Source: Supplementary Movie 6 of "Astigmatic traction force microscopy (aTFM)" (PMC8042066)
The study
The authors combine traction force microscopy with astigmatic imaging, in which a cylindrical lens makes a bead's image shape depend on its height, so 3D bead positions come from single images without a z-stack. They test it on living cells that pull or push on a soft gel.

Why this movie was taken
It shows the vertical part of the gel displacement during activation of a rat basophilic leukaemia (RBL) mast cell. The cell stably expresses Lifeact-citrine (F-actin label) and sits on a 10 kPa silicone gel coated with IgE, which engages its FcεRI receptors; 100 nm red beads mark the gel surface. Layout: perspective view; upper sheet, surface plot of vertical gel displacement, coloured from blue (0) to red (150 nm); lower plane, greyscale TIRF-SIM image of Lifeact-citrine, placed below for position matching. The beads are not shown. Displacements are relative to the first recorded frame, interpolated between beads and median filtered over 10 time points and about 0.6 µm. One frame per second; printed clock from 1 to 99 s. No scale bar.

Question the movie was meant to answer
How does the vertical displacement of the gel change over time and position, and how does it relate to the cell and its F-actin?

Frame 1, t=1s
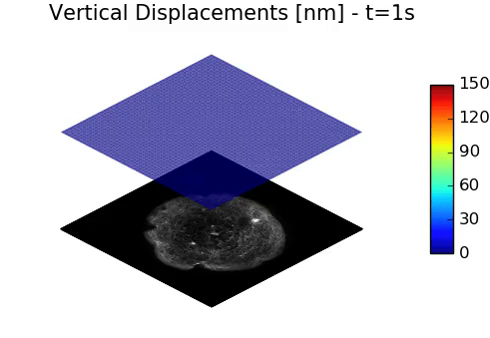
This RBL mast cell has already formed a broad contact with the IgE-coated gel, with a wide basal actin cortex through which it can push or pull on that surface. In other work, clustering of IgE-bound FcεRI activates Lyn and Syk, leading to calcium release, degranulation and reorganisation of actin; in RBL cells landing on IgE-coated surfaces, Arp2/3 nucleates the actin, while myosin-II is scarce at the contact during spreading and builds up later (PMC6405992). Surface-bound IgE should cluster the receptors where the membrane touches the gel, so signalling and force would both arise at this contact. The 10 kPa gel yields elastically, and its beads report how far the surface moves vertically; the experiment asks where and when that happens relative to F-actin.

TIRF restricts Lifeact-citrine to the ventral cortex, where it marks a fine filament meshwork, denser in a peripheral band and sparser centrally. The rounded outline with small notches suggests a lamellar edge adhering unevenly. A few compact bright foci, one near the margin and others more central, are concentrated F-actin. They could be the actin asters and vortices described in activated RBL cells (PMC6405992), podosome-like structures or folded ruffles; one frame cannot decide.

The displacement sheet is flat at zero because this frame is the reference. The cell may already be loading the gel, so only later changes in force will appear.

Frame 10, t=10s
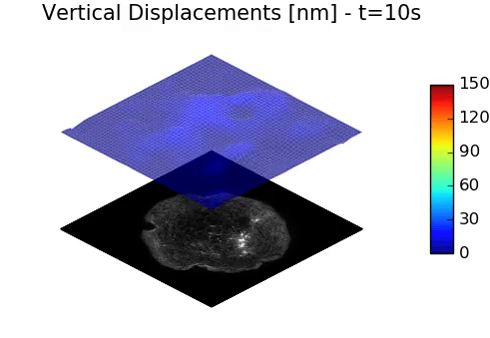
The cell assembles a new cluster of F-actin foci in its ventral cortex while the gel beneath starts to deform. Between about 3 and 5 s, faint dots, one ring-like, brighten into several compact foci well inside the margin, and they persist to 10 s. Such speed suggests local nucleation, probably by Arp2/3, which precedes F-actin at the ring- and star-shaped vortices and asters of activated RBL cells (PMC6405992), though existing filaments gathering or moving closer to the gel would also brighten Lifeact-citrine. The older focus near the margin dims by about a quarter over the same seconds but does not vanish, so these structures build faster than they decay. The edge advances all round the cell.

Gel displacement builds gradually in scattered patches but stays below about 20 nm. One small patch lies approximately over the new cluster, but broader ones lie elsewhere under the cell and near its rim, with weak signal outside. Force is therefore probably not confined to the foci: the wider cortex may contribute, and the gel spreads load elastically. Ten-point median filtering blurs which came first, actin or displacement.

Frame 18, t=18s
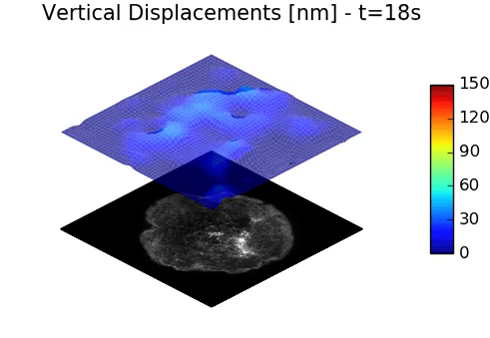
The mast cell is increasing the vertical load on the gel while its new actin foci become a connected network. From 13 s the separate dots in the cluster merge and sprout short strands, and a second small group of streaks strengthens toward the cell centre. Branched assembly linking neighbouring foci could do this. Myosin drawing them together is less likely so early, because myosin-II is scarce at the RBL contact during spreading (PMC6405992), but Lifeact alone cannot exclude it.

The earlier displacement patches strengthen in place, suggesting sustained rather than wandering forces. A patch at the cluster's outer end rises to about 25–30 nm, but the strongest, about 35 nm, form an arc under dimmer cortex in the opposite half of the cell. F-actin brightness is therefore a poor guide to displacement here. If positive means upward, the cell is pulling the gel, probably through adhesions and cortical tension. Weaker patches beyond the edge may be elastic spread or bead-tracking error.

The cell also keeps spreading: the side near the cluster advances slightly and the opposite marginal notch becomes shallower.

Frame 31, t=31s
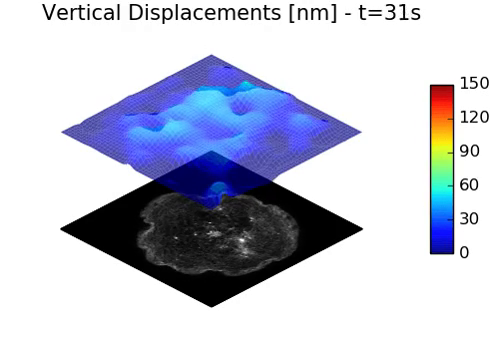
The mast cell keeps loading the gel while its bright actin network comes apart, so force build-up and local F-actin accumulation are now separating. From about 22 to 31 s the joined cluster dims and breaks into a few compact foci and its connecting strand fades, whereas the central streaks gather into a small rosette. New dots appear on the opposite side by about 25 s, so actin is probably being disassembled in one place and nucleated in others.

Displacement rises steadily to about 40–50 nm, still highest in the half of the cell opposite the cluster, and separate patches fuse beneath much of the cell. The gel outside the cell stays low, mostly below about 15 nm, arguing against uniform drift. Sustained cortical tension acting through adhesions could explain this. Low pockets persist under the cell, including under the side lamella near the cluster, so loading is uneven.

That lamella still spreads outward and the margin becomes more scalloped, suggesting local protrusion between slower segments; the opposite notch, which I described as shallowing, persists.

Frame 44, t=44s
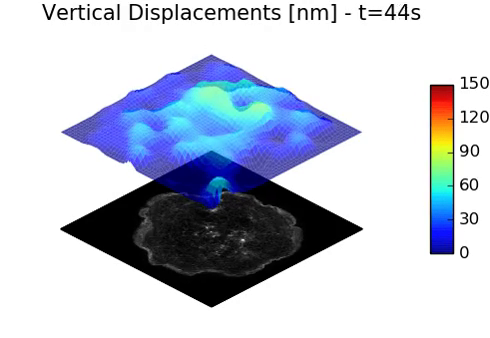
The mast cell concentrates its vertical load along a curved ridge well inside its margin while its basal actin foci wane. The peak climbs from about 55 to 73 nm, fastest after 37 s (about 2.3 nm/s, against 1.4 nm/s before), while the median beneath the cell rises at a nearly constant 1 nm/s. One arm of the ridge lies under dim cortex in the half opposite the cluster; the other ends beside the cluster's last bright spot. A low pocket between ridge and margin, and another near the cell centre, persist. If this is upward pull, cortical tension may be loading a few firm adhesions along the ridge. Gel outside the cell rises to about 10–20 nm in places, which suggests elastic spread or small drift, but neither explains so local a ridge.

The joined cluster shrinks to one small bright spot and the central rosette breaks into scattered dots, so the stronger load does not need a matching actin accumulation. The cortex also dims, through disassembly, spreading over a larger area, loss of close contact or bleaching.

The cell still spreads: on the side opposite the cluster, lamella folds around the larger notch by about 37–40 s and fills it by 44 s, so that notch, which I described as persisting, was temporary. This suggests protrusion continues alongside load build-up.

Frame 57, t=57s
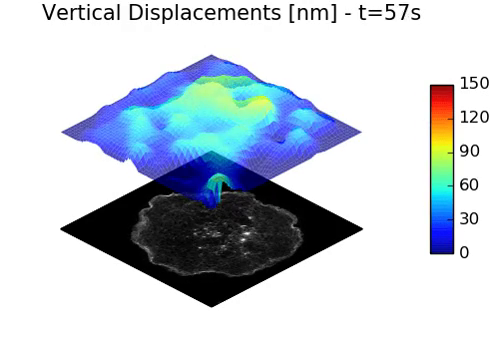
The mast cell keeps adding vertical load, more slowly at its peak than before 44 s, while it rebuilds F-actin foci. The ridge rises to roughly 85–95 nm, and moderate displacement of about 50–60 nm now links much of the area beneath the cell. The ridge and its neighbouring low pockets stay in place, suggesting that fixed adhesions carry the load, if positive means upward pull. The gel around the cell also rises, from about 10 to more than 20 nm, so elastic spread or slow drift accounts for part of the broad gain. A steep separate peak falls outside the cell, so it is more likely tracking or interpolation error than cell force.

From about 48–51 s, the remaining bright spot gains neighbours, and the central dots strengthen by 57 s. The waning I described was therefore temporary: the same regions probably re-nucleate actin, or bring it back toward the gel. The strongest displacement now lies beside the re-forming cluster, although the ridge there rose while the cluster was still waning. At the margin, the lamella advances only slightly while its edge F-actin sharpens, perhaps as filaments concentrate there and spreading slows.

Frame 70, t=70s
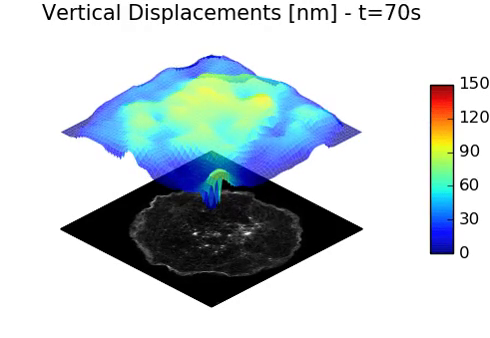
The mast cell and the gel around it now rise together, so most of this interval's added displacement cannot be credited to new cell force. The ridge beside the cluster gains only a little, to about 95–100 nm, while the median beneath the cell climbs from about 50 to 64 nm and a second high area forms inward of the ridge. The gel just outside the cell gains as much, from about 23 to 38 nm, and the low pockets become shallower by a similar amount. Elastic spread or slow focus drift would fit this equal rise; tension shared across a connected cortex and more adhesions remains possible. The companion normal-stress map of this cell weakens slightly over these seconds, so the cell is probably holding its vertical load rather than increasing it.

The F-actin foci keep remodelling: the cluster stays bright but changes shape, while a central dot on its opposite side brightens by 70 s. This patchy turnover does not match the broad displacement rise. The small marginal notch near the cluster fills by about 66–70 s, suggesting that local protrusion continues while the cell loads the gel.

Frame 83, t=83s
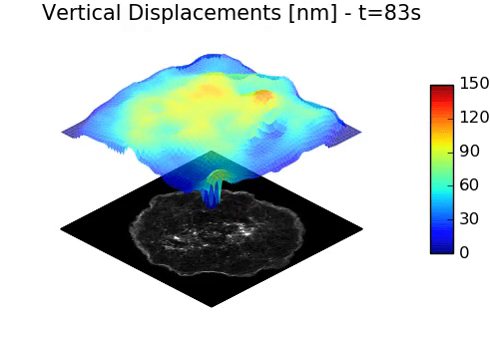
The mast cell opens a small actin-poor patch in its basal cortex and starts F-actin assembly around it, while its vertical load changes little relative to the surrounding gel. By about 72 s a dark spot is visible on the side opposite the cluster; thin actin arcs outline it by 74–76 s, and by 83 s streaks and foci partly cover it. In other RBL cells, Arp2/3-rich actin patterns border cleared cortex, and small stable openings precede granule release (PMC6405992). This site may be such an opening, though a membrane invagination or lift-off from the TIRF field would also look dark. Meanwhile the central dot fades and the cluster persists, reshaping.

Much of the gel beneath the cell reaches about 75–95 nm, and the strongest peak, beside the cluster, reaches roughly 110 nm by 81 s. The median rises by about 10 nm beneath the cell and 8 nm just outside it, so much of this climb may be elastic spread or drift. The new actin site gains no peak of its own.

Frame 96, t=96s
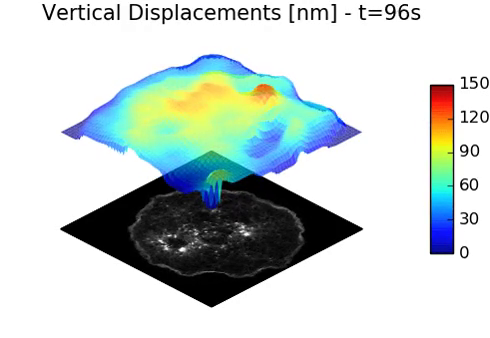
The mast cell now builds a ring of F-actin that widens around a cleared centre, while its vertical load becomes more focused. From about 85 to 96 s, streaks on the side opposite the original cluster give way to bright foci around a centre dimmer than the nearby cortex, and the ring grows to roughly a sixth of the cell's diameter; the original cluster stays about as bright. Actin may be nucleating at the border of an opening cortex, as described in RBL cells before secretion and during central actin disassembly (PMC6405992), or in a podosome-like rosette. Lifting of the membrane out of the TIRF field would also leave the centre dark.

The strongest peak, beside the original cluster, climbs from about 110 to 120–125 nm without matching actin brightening. The broad load nearly levels off: the median beneath the cell rises only from about 75 to 79 nm, and the gel outside stays near 45 nm. A broader area at 100–105 nm extends to the new ring, whose site gains about 9 nm; alignment and filtering leave the link tentative. The pocket under the lamella near the peak deepens slightly, which uniform drift cannot explain. The companion normal-stress map gains opposite signs at peak and pocket, so the cell probably pulls at one and presses at the other.

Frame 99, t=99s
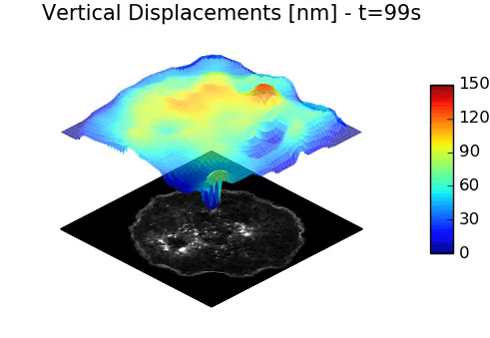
The mast cell holds its load nearly steady over these last three seconds. The strongest peak stays near 120–125 nm, the broader high area near 100–105 nm, and the pocket under the nearby lamella stays low. The ring of F-actin foci keeps its dark centre with only small changes in brightness, so it lasts longer than a flicker, while the edge stays in place. Three seconds cannot show that force has reached a plateau, especially since median filtering can flatten the end of the record.

Across the movie, individual actin foci appeared within seconds, and the first cluster waxed, faded and re-formed over tens of seconds, whereas displacement rose without any matching fall. That mismatch suggests that the load is probably carried by a connected cortex and longer-lived adhesions rather than by each focus. The rise under the cell outpaced the surrounding gel until about 44 s; from then to about 83 s both rose almost equally, so much of the later broad gain may be elastic spread or drift. The growth of the peak beside the deepening pocket is the clearest late change in force. Lifeact alone cannot show whether myosin drives it.

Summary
This RBL mast cell rests on IgE-coated gel, where FcεRI clustering is known from other work to trigger actin remodelling. Its contact area grew by about a third between 1 and 57 s and filled its marginal notches, then by only about 5% to 99 s, most clearly on the side near the first actin cluster, while a narrow F-actin rim persisted. Beneath it, F-actin foci assembled by 5–10 s, joined into a network by 18 s, broke up by 31 s, waned by 44 s and re-formed by 57 s. A second site opened as a small actin-poor patch around 72 s and became a widening, dark-centred ring of foci by 96 s.

Vertical gel displacement built more slowly: about 35 nm in patches at 18 s, about 73 nm along a ridge at 44 s, about 110 nm by 81–83 s, and 120–125 nm at 96–99 s. Beneath the cell the median rose by about 1 nm/s to 70 s and then slowed, but between 44 and 83 s the gel just outside rose almost as much. A connected, tensed cortex acting through longer-lived adhesions probably carries the load; neither myosin nor adhesions were labelled.

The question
Partly answered. Displacement rises from the flat reference at 1 s through scattered patches at 18 s to a ridge at 44–57 s and a broad raised area with local peaks at 83 and 99 s. It is highest under the cell interior and lower around it. Its link to F-actin changes: early on the strongest patches lie under dim cortex opposite the first cluster, whereas from 44 s the peak lies beside that cluster and by 96 s a raised area extends to the later ring. The companion stress map shows normal stress strongest around 57 s and slightly weaker later, so the late broad rise is not simply growing force. Perspective, temporal filtering, possible drift, an unstated sign and an unreliable peak beyond the cell edge prevent exact matching or a test of which comes first.

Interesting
A pocket of low displacement lies under the lamella beside the strongest peak and deepens from 83 to 99 s. The companion normal-stress map takes opposite signs at pocket and peak, growing past 0.1 kPa at each, so the cell probably presses at one place and pulls next to it. The pocket is fairly certain, its cause is not; image adhesions, and use beads far from the cell as a drift control.

F-actin foci surround a dark centre that opens around 72 s, fills, and reopens wider by 90–99 s. In RBL cells, cortical openings bordered by Arp2/3-rich actin patterns precede granule release, and central actin clearing follows spreading (PMC6405992); a podosome-like rosette is an alternative. The ring is clear, its identity unknown; label Arp2/3, vinculin, membrane and a granule-fusion reporter.

Spreading slows sharply while inward lateral displacement, seen in the companion movie, keeps growing to the end. Activation may shift from protrusion toward contraction along the surface rather than stronger vertical pull. This is moderately supported in one cell; track the edge and myosin in many cells, with and without blebbistatin.

